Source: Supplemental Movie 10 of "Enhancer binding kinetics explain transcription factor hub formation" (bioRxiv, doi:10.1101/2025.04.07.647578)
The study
The authors use lattice light-sheet imaging of living, blastoderm-stage Drosophila embryos to follow local accumulations ("hubs") of the transcription factor Dorsal around reporter genes whose enhancers carry different sets of binding sites.

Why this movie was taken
It compares three reporters, one example nucleus each, on the ventral side in nuclear cycle 14. Left, snaDE: minimal snail distal enhancer (about 3 Dorsal sites). Middle, snaDE-1xdl: one Dorsal site removed. Right, snaDE-2xdl: two removed. Gray is endogenously tagged Dorsal-mNeonGreen, shown as a 3D rendering; signal outside the nucleus was set to zero. A coloured circle marks the tracked reporter site, located from MS2/MCP-mCherry signal at nascent RNA (that channel is not shown). The position was interpolated between transcription bursts. The legend says contrast limits are equivalent across conditions. Volumes are about 9.6 s apart; each panel has its own clock, from 0.00 to about 34 min. Scale bars 2 µm.

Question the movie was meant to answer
How does Dorsal signal behave over time in the nucleus and at the circled site, and does this differ between the three reporters?

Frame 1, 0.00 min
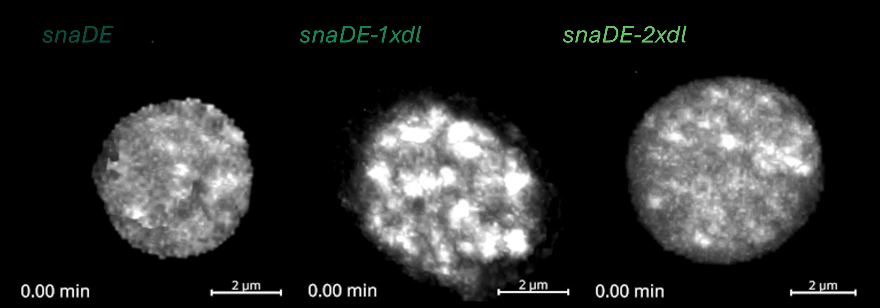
Dorsal, the fly's NF-κB-family factor, is already concentrated unevenly inside all three nuclei. On the ventral side, Toll signalling triggers degradation of its cytoplasmic anchor Cactus, so Dorsal enters nuclei and, with Twist and the pioneer factor Zelda, activates mesoderm genes such as *snail*. In the same embryos, Zelda and Bicoid molecules bind DNA for only seconds (PMC6307861). Dorsal probably behaves similarly, so a hub would be a local enrichment maintained by exchange. The experiment asks whether removing Dorsal sites from one enhancer changes how often, how strongly or how long Dorsal gathers there.

Each rounded, interphase nucleus, roughly 4.5–6 µm across, holds many Dorsal-rich patches over a diffuse pool. Patches are modest in the snaDE and snaDE-2xdl nuclei but large and intense in the snaDE-1xdl nucleus, where the brightest saturate the display and hide internal differences. One reporter among thousands of genomic targets is unlikely to reorganise Dorsal nucleus-wide; this contrast more probably reflects the embryo, position in the Dorsal gradient, time since mitosis or rendering. Comparisons should therefore be made against each nucleus's own background.

No reporter site is circled yet, possibly because nascent RNA has not yet been detected, so none of these patches can be assigned to a reporter.

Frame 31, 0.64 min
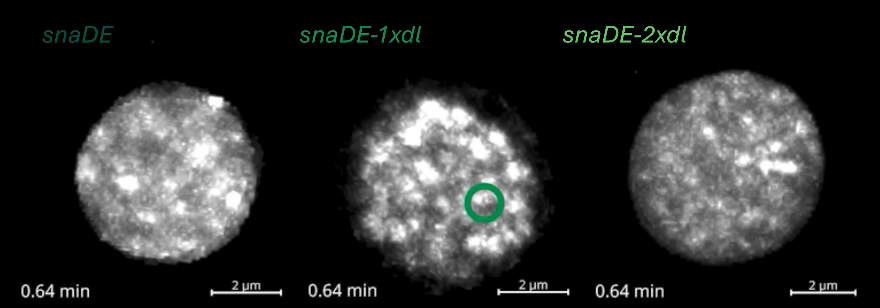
The snaDE-1xdl reporter has probably begun making detectable RNA: its site is circled from 0.48 min, and since positions are interpolated only between bursts, a first mark should reflect real MS2 signal. Dorsal at that site is no more than moderate, with brighter patches elsewhere in the same nucleus, so detectable transcription here does not coincide with one of the nucleus's most intense accumulations. The other two reporters remain unmarked, but one nucleus each, with clocks perhaps not aligned to mitosis, cannot rank their onset.

Dorsal patches change shape and brightness between volumes in all three nuclei, as expected if molecules exchange while chromatin moves, although nuclear motion and the rendering add to this. A Dorsal-rich region on one side of the snaDE-2xdl nucleus stays recognisable throughout, so some neighbourhoods outlast the flicker.

The snaDE nucleus widens from about 4.6 to 5.2 µm and gains brighter foci, probably post-mitotic swelling with continuing Dorsal import, though changing segmentation could contribute.

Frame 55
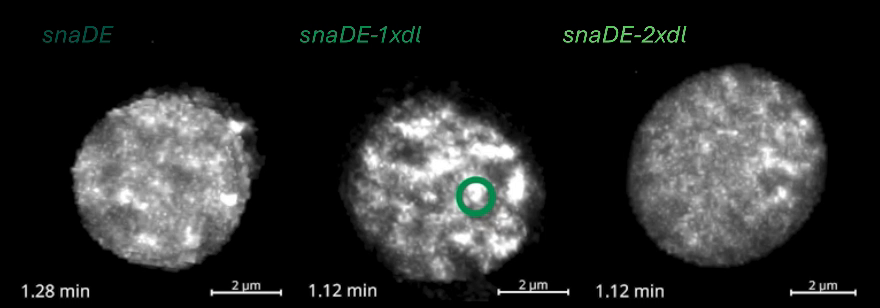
Dorsal gathers at the snaDE-1xdl reporter within one volume, about 10 s. The site was only moderately bright at 0.64 min, bright enough to saturate the display at 0.80 min, then partly filled at 0.96 min and a smaller focus at 1.12 min. One lost site therefore does not prevent local enrichment. Dorsal probably builds up through rapid binding and exchange, helped by remaining sites and co-factors such as Zelda, but a neighbouring Dorsal-rich patch drifting into the tracked position would look similar, as patches nearby also merge and split. The rise follows the first mark, but without the MS2 channel it cannot be tied to a burst.

In the snaDE-2xdl nucleus, the bright bar in the persistent Dorsal-rich region disperses into smaller patches, though that side stays enriched: the neighbourhood outlasts its individual foci. Neither this reporter nor snaDE is marked yet. The snaDE nucleus stays near 5 µm, so its earlier widening is weak evidence for sustained swelling.

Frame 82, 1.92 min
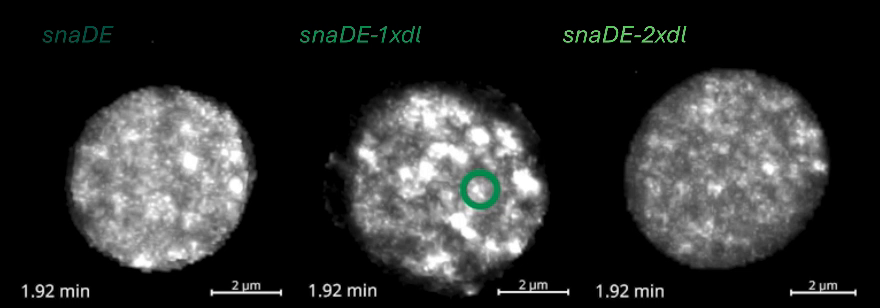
Dorsal leaves the snaDE-1xdl reporter and then partly returns within about half a minute, so enrichment there is intermittent. The focus shifts off-centre at 1.28 min, the site falls to an even, moderate level by 1.44–1.60 min, a bright off-centre focus appears at 1.76 min, and only a weaker one remains at 1.92 min. Bound molecules probably dissociate and others rebind at the remaining sites, but a neighbouring patch crossing the tracked position, or an interpolated position slightly off the gene, could give the same sequence. The circle persists through the dip, which does not show that transcription continued.

In the snaDE nucleus, an intense patch stands out near the centre at 1.76 min and is smaller or displaced one volume later. Some large accumulations at unmarked loci are thus as brief as those at the reporter. In the snaDE-2xdl nucleus, the Dorsal-rich side becomes less distinct at 1.44–1.60 min before foci reappear there, so my earlier description of a steadily persistent neighbourhood was too strong. Neither reporter is marked yet.

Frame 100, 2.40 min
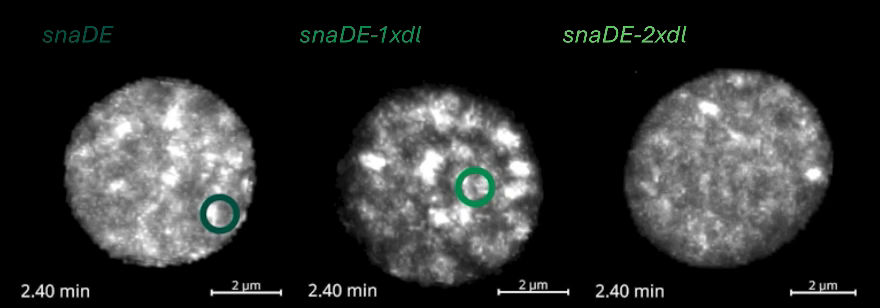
The snaDE reporter has probably begun making detectable RNA, because its first mark appears at 2.40 min. The site lies near the nuclear edge in this view. Dorsal there is uneven, brighter on the side facing the nuclear interior, and foci elsewhere in the nucleus are comparable or brighter. As with snaDE-1xdl, first detection does not coincide with an exceptional accumulation, although Dorsal could have gathered before the RNA became visible.

At snaDE-1xdl, Dorsal partly rebuilds. The site is fairly even and only modestly bright at 2.08 min, bright along one margin at 2.24 min, and at 2.40 min bright on two sides of a darker strip, averaging nearly half as much again as the typical nucleoplasm. This is still weaker than the filled site of 0.80 min. It could be rebinding near the gene, neighbouring patches at its border, or a slightly misplaced interpolated position.

In the still-unmarked snaDE-2xdl nucleus, a focus is bright at 2.08 min, faint at 2.24 min and bright again nearby at 2.40 min, so flicker is not peculiar to reporters. The snaDE nucleus reaches about 5.4 µm, and the other two also widen slightly, making gradual swelling after mitosis more plausible than I judged earlier.

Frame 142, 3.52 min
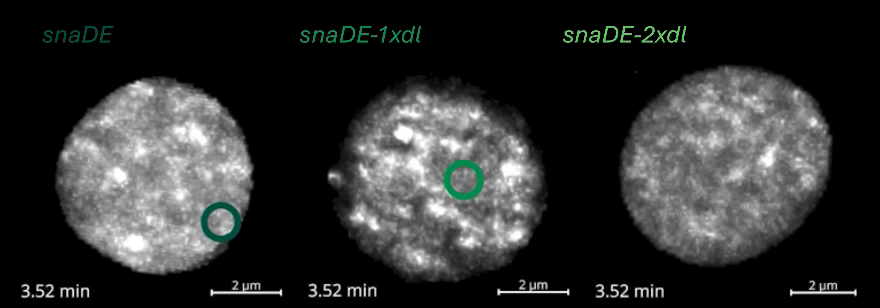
Dorsal stays gathered at the snaDE-1xdl reporter for one more volume and then, after a weaker return, falls to the level of the surrounding nucleoplasm. Two joined bright foci lie inside the tracked site at 2.56 min. The site is only moderate at 2.72 min, brighter again at 2.88–3.04 min, and dim and even from 3.20 to 3.52 min. Intense patches persist elsewhere in that nucleus, so the loss is local rather than nucleus-wide. Dissociation outpacing rebinding is a probable cause, but a hub drifting away from an interpolated position would look the same.

The snaDE site stays near the nuclear edge, with a brighter interior-facing margin at 2.40 and 2.88 min and little enrichment between or afterwards. Having all its Dorsal sites therefore does not guarantee a steady hub.

The still-unmarked snaDE-2xdl nucleus loses its two strong foci by 2.56 min, and mostly weaker, short-lived patches follow.

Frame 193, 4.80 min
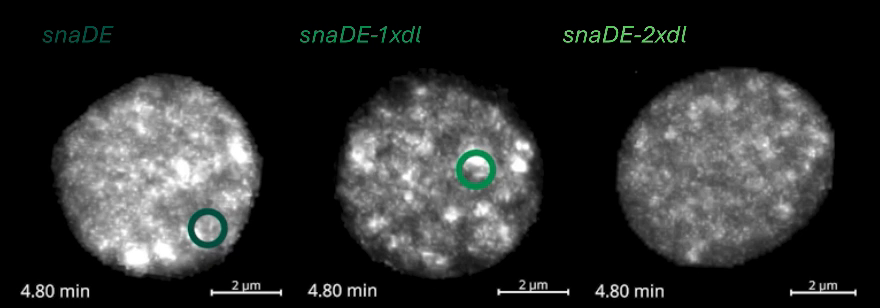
Dorsal regathers strongly at the snaDE-1xdl reporter after more than a minute of low signal. The site stays close to nucleoplasmic level from 3.20 to 4.32 min, becomes briefly patchy and brighter at 4.48 min, is even again at 4.64 min, and then holds a saturated, off-centre focus at 4.80 min. The strong gathering therefore appears within one volume, about 10 s. The rest of that nucleus is no brighter by then, so this is local enrichment rather than a general rise. Rebinding at the remaining sites, perhaps helped by co-factors, is a probable cause. However, a small patch sits just outside the site at 4.32–4.48 min, so a neighbouring hub moving in would also fit.

The snaDE site brightens only slightly at 4.32–4.48 min and is even again by 4.80 min. An unmarked patch at that nucleus's edge recurs in nearly every volume from 4.00 to 4.80 min, missing only at 4.64 min, when an intense patch stands near the centre instead. Another recurs beside the snaDE-1xdl reporter. Some neighbourhoods thus regain Dorsal repeatedly.

The snaDE-2xdl nucleus remains unmarked, with small, weak, changing foci.

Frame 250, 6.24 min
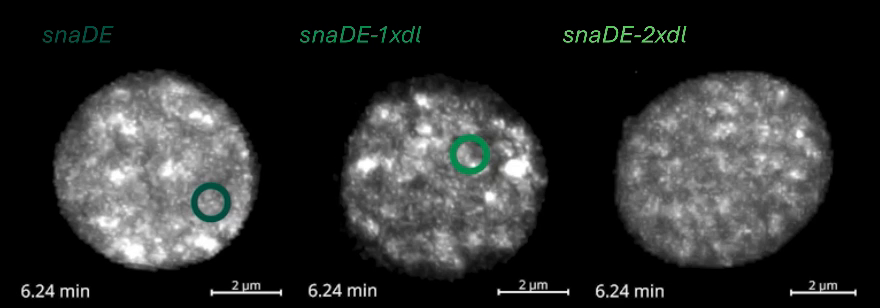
Dorsal holds its strong focus at the snaDE-1xdl reporter for one more volume, disperses, and then returns less strongly for longer. The focus is still intense at 4.96 min but gone by 5.12 min, so it lasts about 10–30 s. A partial focus appears at 5.28 min and fades at 5.44 min. From 5.60 to 6.24 min the site stays about 20–40% above the typical nucleoplasm in every volume, with bright off-centre foci at 5.76 and 5.92 min. The recurrent patch beside this site is visible as a separate structure while the reporter focus is bright, so that patch did not simply move into the site, though a different neighbour could have. Repeated filling and emptying probably reflects clusters of short binding events at the remaining sites, but tracking error remains possible.

The snaDE site stays near background, brightening slightly at 5.76 min beside a focus just outside it, then dimming by 6.08 min. Foci recur near that nucleus's centre, so Dorsal still gathers elsewhere.

In the snaDE-2xdl nucleus, two compact edge foci at 5.76 min are gone by 6.08 min. Its reporter remains unmarked, which would fit delayed activation, but one nucleus cannot establish that.

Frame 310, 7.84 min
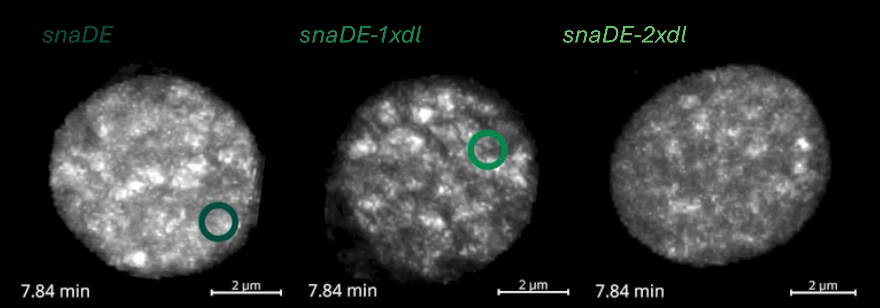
Dorsal peaks once more at the snaDE-1xdl reporter before the site turns dim. The enrichment present at 6.24 min grows through an off-centre focus at 6.40 min to a bright one at 6.56 min. The site then averages about 1.5 times the typical nucleoplasm, as high relative to its nucleus as at 4.80 min, though less intense on the display. It falls to moderate, more even signal by 6.72 min and is dim by 7.20 min. Clustered rebinding could cause this rise, as could a passing hub. At 7.52 min only the margin facing a bright neighbouring patch lights up, more likely that patch's border than rebinding, and by 7.84 min the site is near background.

The snaDE site brightens slightly at 6.56 min, mainly along its outer margin, and shows a brief bright stripe at 6.88 min. It returns to background by 7.04–7.52 min and rises modestly at 7.84 min. Meanwhile an intense patch at that nucleus's edge is recognisable from 6.24 to 7.84 min. Dense or high-affinity binding sites could sustain it through continual exchange, but its locus is unknown.

In the unmarked snaDE-2xdl nucleus, compact foci recur near one edge from 6.72 min but are indistinct at 7.52 min, suggesting repeated binding in that neighbourhood.

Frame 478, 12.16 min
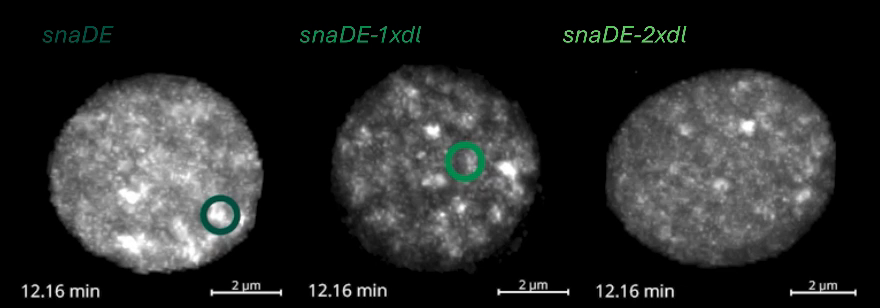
Dorsal gathers clearly at the snaDE reporter for the first time in these notes. That site stays near nucleoplasmic level for most of the interval, rising slightly at 8.48 and 9.60 min, then holds a compact bright focus at 12.16 min, while the rest of the nucleus does not brighten. Clustered binding at its intact Dorsal sites is a probable cause, but one volume cannot show how long it lasts or exclude a neighbouring hub moving in.

Dorsal visits the snaDE-1xdl site briefly and repeatedly. An intense off-centre focus lies inside at 9.60 min, continuous with the patch beside it, and has left one volume later, so a neighbouring hub touching the site is the likelier source. Weaker filling follows at 10.08 and 11.52 min, and partial, off-centre signal at 10.72, 11.04 and 12.16 min. The neighbouring patch usually lies about 0.8 µm away until 9.9 min and mostly 1.0–1.5 µm away afterwards, supporting a separate locus. Elsewhere in that nucleus, broad patches give way to fewer, compact foci over a darker background, perhaps reflecting chromatin reorganisation, a falling free Dorsal pool or bleaching.

The snaDE-2xdl reporter remains unmarked, although Dorsal foci still form in its nucleus.

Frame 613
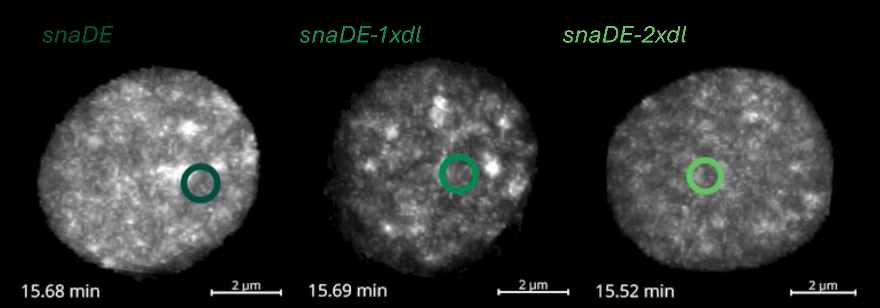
The snaDE-2xdl reporter probably begins making detectable RNA, since its first mark appears at 13.60 min: losing two Dorsal sites has not abolished activation. A small, compact Dorsal focus lies inside the site at 13.76 min, and the site is near nucleoplasmic level from 14.40 to 15.52 min. Brief binding at the remaining site, probably aided by Zelda or Twist, could produce this, as could a passing hub. The late mark might suggest delayed activation. However, in the minimal *snail* distal enhancer, single Dorsal- or Twist-site mutations mainly lowered transcriptional amplitude without significantly delaying initiation (PMC10629816). Here snaDE-1xdl was also marked before intact snaDE, so nucleus-to-nucleus variation or weak, undetected bursts may explain the timing.

Dorsal's focus at the snaDE reporter fades over the next few volumes and is gone by 12.64 min. A compact focus returns for one volume at 15.04 min; at 15.68 min a bright patch lies just outside the site, showing how neighbours can confuse such readings.

The snaDE-1xdl site remains mostly weak, partly filling at 14.89 min. The patch beside it, indistinct at 14.41 min, otherwise fluctuates about 0.7–1.4 µm away, so the widening I described was not sustained.

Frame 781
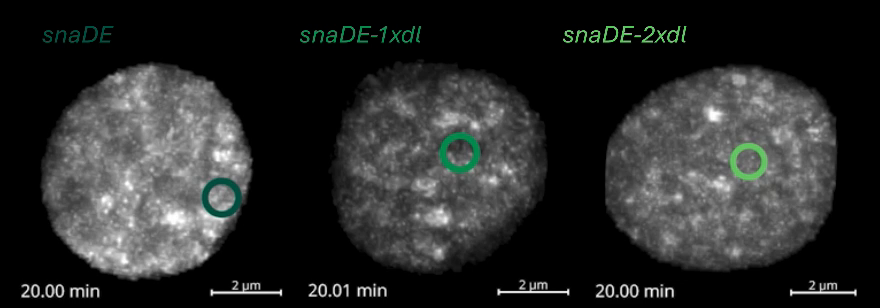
Dorsal is intense at the snaDE-1xdl reporter from 17.29 to 17.77 min, four successive volumes, but site and hub coming together is at least as likely as new binding at the reporter's remaining sites. A hub lies about 0.85 µm away at 17.13 min. From 17.45 to 17.77 min a saturated, off-centre focus fills the side of the site facing it. Between 17.13 and 17.45 min the tracked position shifts about half a micrometre toward that side of the nucleus, whereas the bright hub shifts less. By 17.93 min a hub is about 0.85 µm away again. Chromatin motion or an interpolated position could produce this. Another patch about 1.2 µm away at 17.45 min leaves it uncertain which hub is the recurrent neighbour. By 19.21–20.01 min the site is again moderate or dim. Saturated foci are scarcer across that nucleus as its overall Dorsal signal continues to fall, perhaps partly by bleaching.

The snaDE site drifts to the nuclear edge with little enrichment beyond a brief focus at 17.92 min, even as strong foci recur at that nucleus's lower margin. The snaDE-2xdl site shows mainly faint graininess, slightly stronger at 17.76–17.92 and 19.84 min, while brighter foci form elsewhere. Neither reporter sustains a hub here.

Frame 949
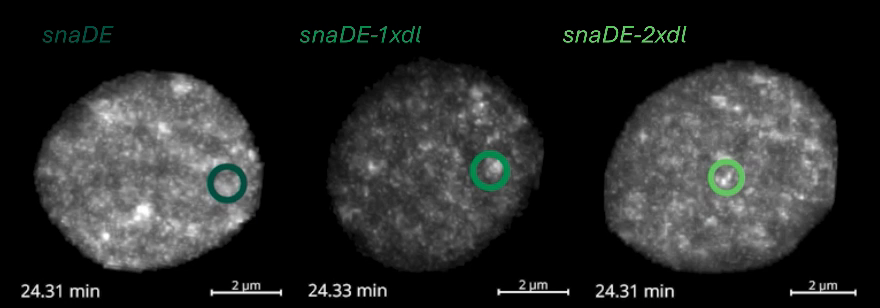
Dorsal gathers briefly at all three reporters. At intact snaDE, a compact bright focus fills much of the site at 23.35 min and is gone one volume later; otherwise that site stays near background. Clustered binding at its Dorsal sites could produce this, though a passing hub would look similar.

At snaDE-2xdl, compact foci lie inside the site at 20.32, 21.76, 23.68 and 24.31 min, with weaker signal between. Binding at the roughly one remaining Dorsal site, probably helped by Zelda or Twist, could nucleate these. However, a hub sits about 0.7 µm away in the volumes after 23.68 min, so a mobile neighbour also fits.

At snaDE-1xdl, the site fills at 20.17 min for one volume. A saturated focus lies inside at 21.45 min, at the margin by 21.77 min, outside at 21.93 min and partly inside again at 22.25 min, leaving the site near background with foci just outside at 22.57–22.73 and 23.37–23.69 min. This sequence fits a mobile neighbouring hub at least as well as rebinding. Bright off-centre foci then occupy the site in three successive volumes from 24.01 to 24.33 min. Intense foci still form elsewhere in that nucleus although its overall Dorsal signal has fallen. Hub frequency here does not simply follow site number.

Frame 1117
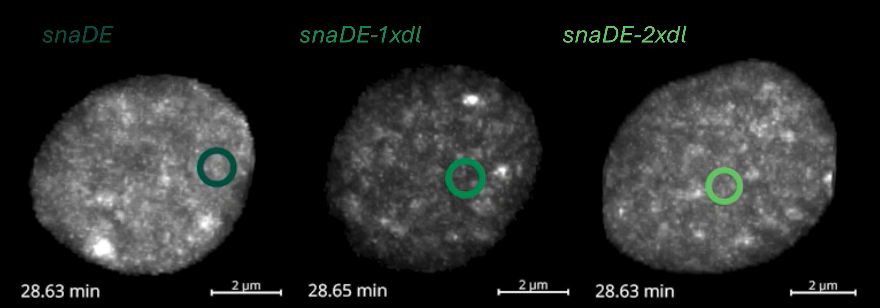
Dorsal stays at the snaDE-1xdl reporter unusually long. Bright foci occupy the site in every volume from 24.01 to 25.13 min, more than a minute, and it is near background by 25.29 min. Repeated rebinding at its remaining sites could sustain this, but a hub lies about 0.7 µm away just before and just after, so the tracked site may have moved onto and off one. The site then stays mostly dim.

At snaDE-2xdl, Dorsal seems to step in and out: foci lie inside at 24.47, 24.79, 25.11 and 25.43 min, but in the intervening volumes the site is near background and a hub sits about 0.7 µm away. This alternation favours one hub moving relative to the tracked position over independent binding events. The hub is about 0.8 µm away at 26.39 min and indistinct by 27.03 min.

At intact snaDE, the site is filled above its surroundings at 25.75–25.91 min, holds a focus toward one margin at 26.39 min, and brightens again at 27.83–28.15 min. Clustered binding could produce this, although stronger hubs form elsewhere in that nucleus.

An unmarked hub in the snaDE-1xdl nucleus recurs in most volumes from 25.61 to 28.65 min, indistinct at 25.93 and scattered at 28.33 min, so sustained accumulation probably depends on local chromatin or binding-site content.

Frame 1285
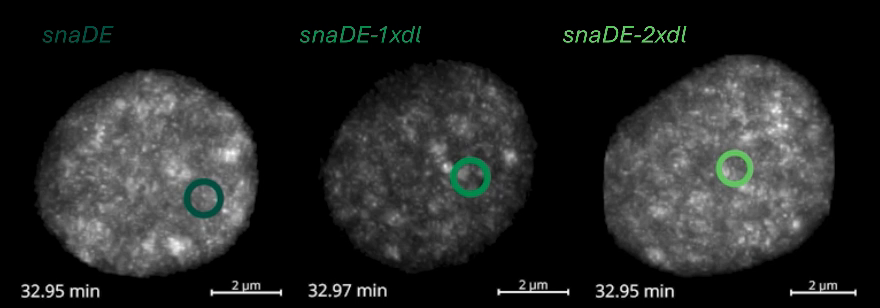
Dorsal gathers at the intact snaDE reporter for longer than before. Its site is filled above the nucleoplasm in every volume from 29.43 to 29.91 min, strengthens to a bright peak at 29.91 min, and then fluctuates at a lower level to about 31.2 min. No bright neighbour touches it at the peak, so clustered binding at its Dorsal sites is plausible, although an intense patch lies just outside by 30.07 min.

At snaDE-2xdl, a saturated focus lies inside for one volume at 29.27 min, its strongest enrichment so far, while another hub is visible about 0.95 µm away. A bright off-centre focus is inside again from 30.55 to 30.87 min, three volumes, before a hub appears about 0.8 µm away at 31.03 min and little enrichment remains. A hub moving in and out, or tracking error, fits this as well as repeated binding at the remaining site with help from Zelda or Twist.

The snaDE-1xdl site shows small foci at 30.41 and 30.89–31.53 min and a brighter one at 32.49 min, with dim volumes between. That nucleus's other prominent hub is faint at 28.97 min and bright at 29.29 min. Bright foci then reappear at the nuclear edge at 30.09–30.25 and 31.05–31.21 min and deeper inside at 31.85–32.01 min, so hub formation in that region continues, though it may not be one hub.

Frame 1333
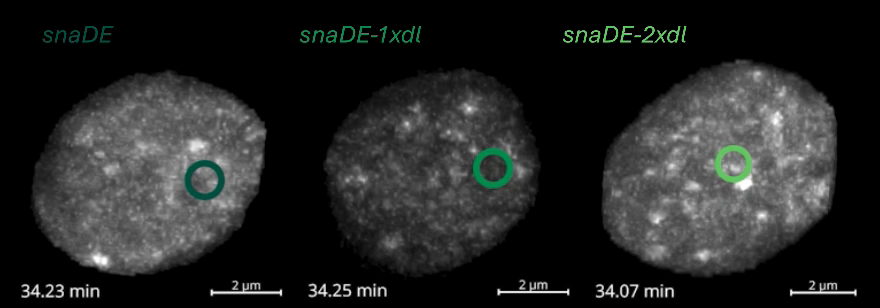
Dorsal gathers at the intact snaDE reporter and disperses within about one volume: a bright focus fills much of the site at 33.27 min and is largely gone by 33.43 min. Moderate signal returns at 33.75–33.91 min. No obvious neighbour borders the site at the peak, so clustered binding at its Dorsal sites is plausible, though unproven.

At snaDE-2xdl, Dorsal occupies the site in four successive volumes. A hub lies about 0.8 µm away at 33.11 min, and a saturated focus sits inside at 33.27 min with no separate neighbour, suggesting that the hub moved in or tracking shifted. From 33.43 to 33.75 min, however, bright foci inside coexist with an equally strong hub about 0.8–0.9 µm away, so some Dorsal may bind at the reporter itself. The site fades at 33.91 min, and by 34.07 min a hub abuts it. The snaDE-1xdl site stays mostly dim despite nearby hubs, brightening once at 33.93 min.

Across the movie, all three reporters show intermittent enrichment, usually for one or a few volumes; the longest continuous episode is just over a minute, at snaDE-1xdl. Site loss may change hub frequency or duration, but these single nuclei show no clear ranking.

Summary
Toll signalling lets Dorsal enter ventral nuclei, where it forms patches over a diffuse pool. Zelda and Bicoid bind DNA for only seconds in these embryos (PMC6307861); if Dorsal does likewise, a hub must be maintained by exchange, probably aided by clustered sites, Zelda and Twist. The reporters are first marked, implying detectable RNA, at 0.48 min (snaDE-1xdl), 2.40 min (snaDE) and 13.60 min (snaDE-2xdl), none with exceptional Dorsal at the site. At snaDE-1xdl, Dorsal gathers within one volume at 0.80 min, again at 4.80–4.96, 6.56 and 9.60 min, and for longer at 17.29–17.77 and 24.01–25.13 min; a neighbouring hub may explain several of these. At snaDE, clear gatherings come at 12.16, 23.35, 25.75, 29.43–29.91 and 33.27 min. At snaDE-2xdl they are clearest at 24.47–25.43 (on and off), 29.27, 30.55–30.87 and 33.27–33.75 min, usually with a hub nearby. All three nuclei enlarge. Dorsal becomes dimmer in all of them, by about 60% in snaDE-1xdl and 30% in snaDE from its early peak, and by about 30% in snaDE-2xdl, which levels off after about 11 min. Bleaching may contribute.

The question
The movie answers this partly. Patches form, move and fade throughout each nucleus, and enrichment at every reporter is intermittent, lasting from one volume (about 10 s) to four at snaDE and snaDE-2xdl and eight (just over a minute) at snaDE-1xdl. The site averages more than 1.3 times its nucleus's typical level in about 8% (snaDE), 21% (snaDE-1xdl) and 15% (snaDE-2xdl) of marked volumes. Over the whole movie that is not clearly more than at other positions equally far from the nuclear centre (about 4%, 16% and 18%). After 24 min, snaDE and snaDE-1xdl are enriched more often than such positions (22% against 3%, and 20% against 5%), whereas snaDE-2xdl is not (22% against 23%). This would fit a weaker hub once two sites are lost, but one nucleus per reporter cannot establish it, and across the movie there is no clear ranking by site number. Different starting Dorsal patterns, overlap in the rendering, neighbouring hubs and interpolated positions, which typically shift about 0.25 µm per volume, all interfere. Many nuclei, normalised to their own background, are needed.

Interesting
1. Some unmarked loci keep or regain Dorsal as persistently as the reporters do, or more so, as at the snaDE nuclear edge (6.24–7.84 min) and in snaDE-1xdl (most volumes, 25.61–28.65 min). They may be genomic targets with dense sites. I am fairly sure they recur, but not of their identity. Labelling candidate loci such as endogenous *snail* would test this.

2. Dorsal in snaDE-1xdl changes from broad, intense patches (0.00 min) to sparse, compact foci over a dark background (34.25 min), mostly after the nucleus has done its early swelling. Nuclei carrying other reporters in the same study look similarly coarse early and finer later, so this is probably not caused by the lost site. Post-mitotic chromatin decondensation, dilution or bleaching could explain it. The change is clear, its cause uncertain. Imaging Dorsal with labelled histone, plus a bleaching control, would help.

3. At snaDE-2xdl, Dorsal alternates volume by volume between the site and a hub about 0.7 µm away (24.47–25.43 min), as if one hub and the tracked position shift against each other; at 33.43–33.75 min foci inside and outside coexist. A neighbouring target could sometimes supply Dorsal to the reporter, or this could be tracking error and chance proximity. My confidence is low. Tagging the reporter DNA directly, moving the transgene elsewhere and comparing with random nuclear positions would distinguish these.

